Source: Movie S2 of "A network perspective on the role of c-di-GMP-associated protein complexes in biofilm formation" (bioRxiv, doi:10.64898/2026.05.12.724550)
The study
The authors map protein partners of ten c-di-GMP-binding proteins in the plant-root bacterium Pseudomonas fluorescens SBW25 by yeast two-hybrid screening, silence the genes by CRISPR interference to score biofilm and swarming, and examine where some of the proteins sit in the cell.

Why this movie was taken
It belongs to the localization part, in which c-di-GMP-binding proteins were fused to a fluorescent protein. Here the protein is RimA (PFLU0263), a phosphodiesterase that degrades c-di-GMP, fused at its C-terminus to mNeonGreen (green). It is made from a rhamnose-inducible plasmid in cells that also keep the normal chromosomal rimA gene. Cell membranes are stained with FM4-64 (red). Live cells grown in LB lie on an agarose-coated slide and are imaged by spinning disk confocal microscopy with a 100x objective. Single panel, both colours merged, 15 frames. No clock or scale bar is visible in the frames supplied, and the frame interval is not stated. The fusion is presumed to be the unmutated RimA, as no label says so.

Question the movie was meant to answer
Where in the cell is RimA found, and does its distribution stay the same or change over time?

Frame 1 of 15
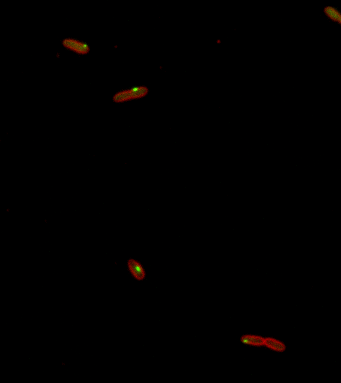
RimA helps set the level of c-di-GMP, the second messenger that in Pseudomonas generally favours attachment and biofilm over swimming and swarming. Diguanylate cyclases make it and phosphodiesterases such as RimA break it down. Earlier work in SBW25 places RimA with RimB and RimK, the enzyme that adds glutamates to ribosomal protein S6, so RimA's activity can influence which proteins the ribosomes make. Because c-di-GMP is a small, diffusible molecule, where its enzymes gather may decide which partners sense a change. The movie asks whether RimA keeps a fixed address or moves.

At the start, RimA-mNeonGreen is concentrated in one compact focus in four cells, over a weaker cytoplasmic signal, so part of the pool is clustered and part dispersed. The address varies: near a pole at the cell edge, along the side wall close to a shallow mid-cell constriction, or in the middle of a short cell. In the deeply constricted pair, outlined by FM4-64, only one half has a focus, near its outer pole, so division could leave sister cells unequal. The partly visible cell at the edge of the field shows only dispersed signal. The foci may be functional complexes, or aggregates caused by plasmid expression; one frame cannot tell.

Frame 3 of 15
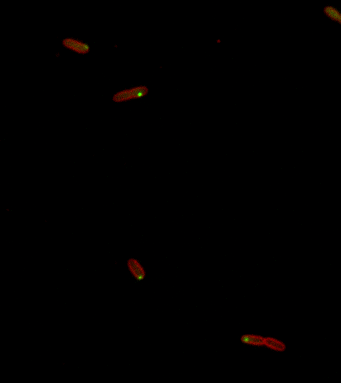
RimA has no fixed address: its clusters move inside cells whose membranes stay in place, so the different positions at the start were probably moments along a path rather than separate anchoring sites. In the short cell, the cluster goes from the middle to one pole within a single frame and is still there, dimmer, in the next. In the long cell, it leaves the side wall beside the constriction, gives way to a diffuse haze in the same half, then reappears as a compact focus near the opposite wall. It probably passed out of the thin confocal slice, though dispersal and reassembly would look similar.

In the deeply constricted pair, the focus only jitters near its outer pole, and the sister half still has none. Wandering interrupted by pauses suits a large particle diffusing through crowded cytoplasm, perhaps steered around the nucleoid; active transport remains possible. Mobility argues against firm membrane attachment, but does not separate a functional complex from a mobile aggregate.

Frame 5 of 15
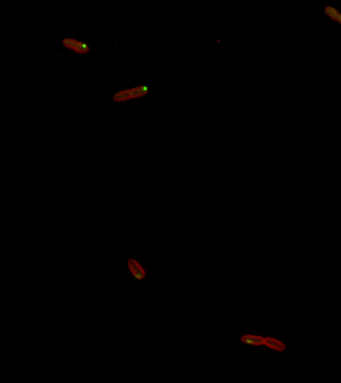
RimA clusters keep roaming, each still confined to one end or half of its cell. In the long cell, the cluster goes from the side wall to the pole in two steps, stretched midway and compact again on arrival. The stretching is probably movement during the exposure, though two touching clusters would look alike. It stays on its side of the shallow constriction; a segregated nucleoid might hinder crossing, but so few steps could also be chance.

In the uppermost cell, a faint polar patch becomes a sharp focus just inside the pole, then shifts to the side wall, while the short cell's polar cluster loses its compact shape and leaves only a weak haze at that end. Dispersed RimA signal has meanwhile fallen to about half since the start, and FM4-64 to about three quarters, so slow bleaching is probably under way. It cannot explain opposite changes in neighbouring cells, which fit passage through the confocal slice, although real dispersal remains possible.

In the dividing pair, the cluster leaves the pole for the side wall and dims, so the earlier "jitter" was only a pause. The sister half still lacks a visible focus.

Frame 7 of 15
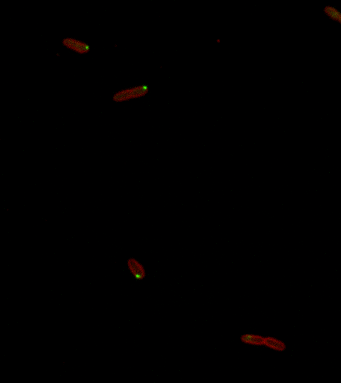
RimA clusters now spend their time at cell ends, and the short cell gives the best evidence yet that a cluster survives when it drops from view. Its polar patch blurs into a broad, faint haze over the same half, then a bright, compact focus is back at that end one frame later. The rest of that cell did not visibly brighten during the gap, as might be expected if the cluster had dissolved, so it probably drifted above or below the confocal slice, where it would look blurred, and returned; partial spreading and rapid reassembly could look similar.

In the uppermost cell, the cluster slides from the side wall to the pole tip, dimming on the way. The long cell's cluster only shifts slightly beside its pole, a pause like the dividing pair's earlier one. That pair's cluster now moves to the outer pole and then to the opposite wall, where it is fainter, and its sister half still shows none.

Repeated returns to the ends fit a large particle kept out of the nucleoid, though no DNA marker tests this and weak, reversible polar binding would look similar.

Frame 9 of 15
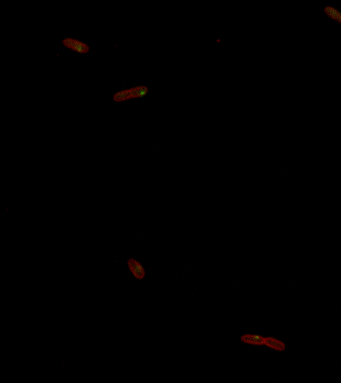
RimA's stay at the cell ends was temporary: clusters in all four cells move away from their poles or further along the cell, which weakens last note's case for polar retention. In the uppermost cell, the cluster leaves the pole tip and fades inward along the side wall. In the short cell, it moves off the pole and becomes a faint haze near mid-cell, where it began. In the long cell, it stretches across the cell's width, then appears dimmer by the opposite wall.

Three clusters dim together, so bleaching or slight focus drift may contribute, but the dividing pair's cluster sharpens as it travels along the wall toward the constriction. It remains in its own half, and the sister still shows none; the narrow neck or a completed septum could block passage.

If nucleoids do exclude the clusters, they probably still slip through the space between DNA and membrane. The hazes could be clusters above or below the confocal slice, or partial dispersal.

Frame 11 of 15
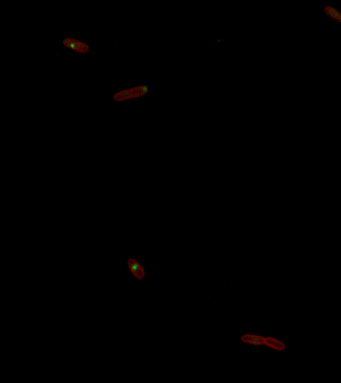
RimA clusters can cross the middle of a cell, so the earlier impression that each was confined to one end or half no longer holds. In the uppermost cell, the signal near one end becomes a faint mid-cell haze, then a sharp focus in the opposite half. The short cell nearly loses its haze before a bright focus appears just off-centre, in the interior where a nucleoid would be expected. That weakens strict nucleoid exclusion, although the cluster could lie above or below the DNA.

These bright returns make bleaching a poor explanation for the last sudden dimming, although the dispersed signal, now about a quarter of its starting level, still declines steadily as bleaching would predict. Neighbours change in opposite directions: the long cell's cluster sharpens at the pole tip, then dims beside it, while the dividing pair's focus pauses at the wall and then becomes a weak haze. Uniform focus drift therefore explains little. Persistent clusters moving through the cytoplasm and out of the slice remain likeliest, though rapid reassembly is possible. The sister half still shows no focus, consistent with a barrier at the division site.

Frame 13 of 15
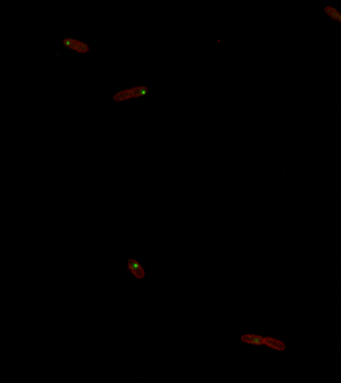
RimA clusters keep travelling as what look like single, lasting particles: each of the four cells shows at most one clear focus. In the uppermost cell, the cluster that crossed mid-cell fades to a haze, then sharpens near the pole of its new half, so its visible positions now span about two thirds of the cell's length. In the long cell, a dim patch beside the pole gives way to a bright focus by the opposite wall, which then edges inward. Such recovery late in the movie again fits re-entry into the confocal slice, although rapid reassembly is not excluded.

The short cell's cluster shifts to the side wall just off mid-cell, then edges only slightly inward, so slowing does not require a pole; crowding or brief binding could cause it, as could chance. The dividing pair's haze tightens at the wall, then blurs again in the interior. Its sister still has no focus, so if the septum is closed, the two daughters will probably inherit unequal clustered RimA.

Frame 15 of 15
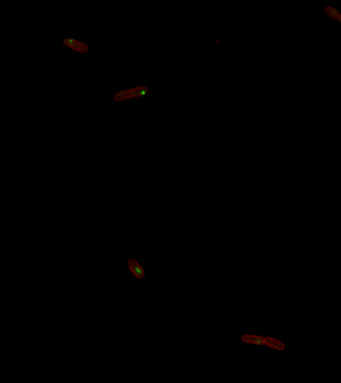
RimA still shows clusters at the end, with no fixed address, while its dispersed signal has faded to between a tenth and a fifth of its first-frame level in several cells. The fade is smooth and FM4-64 also drops, to under half, so bleaching is likelier than RimA loss or recruitment into clusters, though the frames cannot exclude these. In the short cell, the cluster crosses mid-cell from just beyond it on one side, appearing as two touching lobes in the other half and then as a short streak there. Movement during the exposure could draw one particle out this way, but two clusters, or one splitting or deforming, would look alike, so my claim of single, lasting particles is less secure here.

The uppermost cell's focus blurs near its pole, then returns as a dim patch by the side wall. The long cell's stays bright and almost still, so mobility differs between cells at the same moment, perhaps through local crowding or brief binding. The dividing pair's weak haze creeps toward the constriction, and the sister never shows a focus.

RimA's distribution therefore changes over time. Whether these clusters degrade c-di-GMP or are aggregates of the plasmid-made fusion needs native-level expression and an activity test.

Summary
RimA degrades c-di-GMP, the messenger that generally favours biofilm over motility in Pseudomonas, so where RimA gathers could affect which partners sense a change. The frames carry no clock, so times are frame numbers.

In frame 1, four cells each hold one RimA-mNeonGreen focus over weaker dispersed signal, while a partly visible cell shows only dispersed signal. By frame 5, the long cell's cluster has moved from the side wall to the pole. By frame 9, clusters have moved off the pole tips and several are faint. In frame 11, the uppermost cell's cluster is in the opposite half, and the short cell's is bright again in the interior. Frame 15 still shows clusters, one stretched, one compact and two dim.

Outlines marked by FM4-64 stay put, so the clusters move within cells. Most sudden fades are probably exits from the confocal slice, though dispersal and reassembly remain possible. The dispersed signal also fades smoothly, to roughly a seventh in the partly visible cell, probably by bleaching. The likeliest mechanism is diffusion through crowded cytoplasm, with pauses.

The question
RimA is found both dispersed in the cytoplasm and in mobile clusters, usually one visible per cell, and its distribution changes over time. The movie answers this clearly for the clusters in these few cells. Frames 1 and 5 show different addresses in the same cells, frames 9 and 11 show movement across mid-cell and the return of a bright focus, and frame 15 shows that clustering persists.

It answers only partly for RimA in general. One optical slice cannot separate movement in depth from disassembly, and bleaching hides any real change in how much RimA is dispersed. The missing interval prevents measuring speed, and plasmid expression on top of native RimA could create or enlarge clusters. It does not show whether clusters are enzymatically active.

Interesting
First, in the dividing pair, only one half shows a focus in every frame, although the dispersed signal starts out similar in both halves and dips at the neck, where FM4-64 is strong. A closed septum or narrow neck could leave daughters with unequal clustered RimA, and perhaps unequal c-di-GMP. I am confident of the visible asymmetry, but not of its consequence. Z-stacks through division with a c-di-GMP biosensor would test it.

Second, the long cell's cluster stays in one half, whereas those of the uppermost and short cells cross the middle. In E. coli, protein aggregates diffuse passively but stay in the nucleoid-free space at the pole [PMC3636022], so these crossings do not fit strict exclusion. Segregated nucleoids or early constriction could restrict the long cell's cluster, but this is a weak inference from a few cells and could be chance. DNA and septum markers with three-dimensional tracking of many cells would help.

Third, each cell usually has one cluster, yet the short cell's becomes two-lobed and then elongated near the end. It could be fusing, splitting, deforming or simply moving during the exposure; I cannot choose. mNeonGreen is considered monomeric but aggregated when overexpressed in worm neurons [PMC10884832]. Shorter exposures, photobleaching recovery and a native-level fusion, with mNeonGreen alone and a different tag as controls, would test whether it is a dynamic assembly or an aggregate.

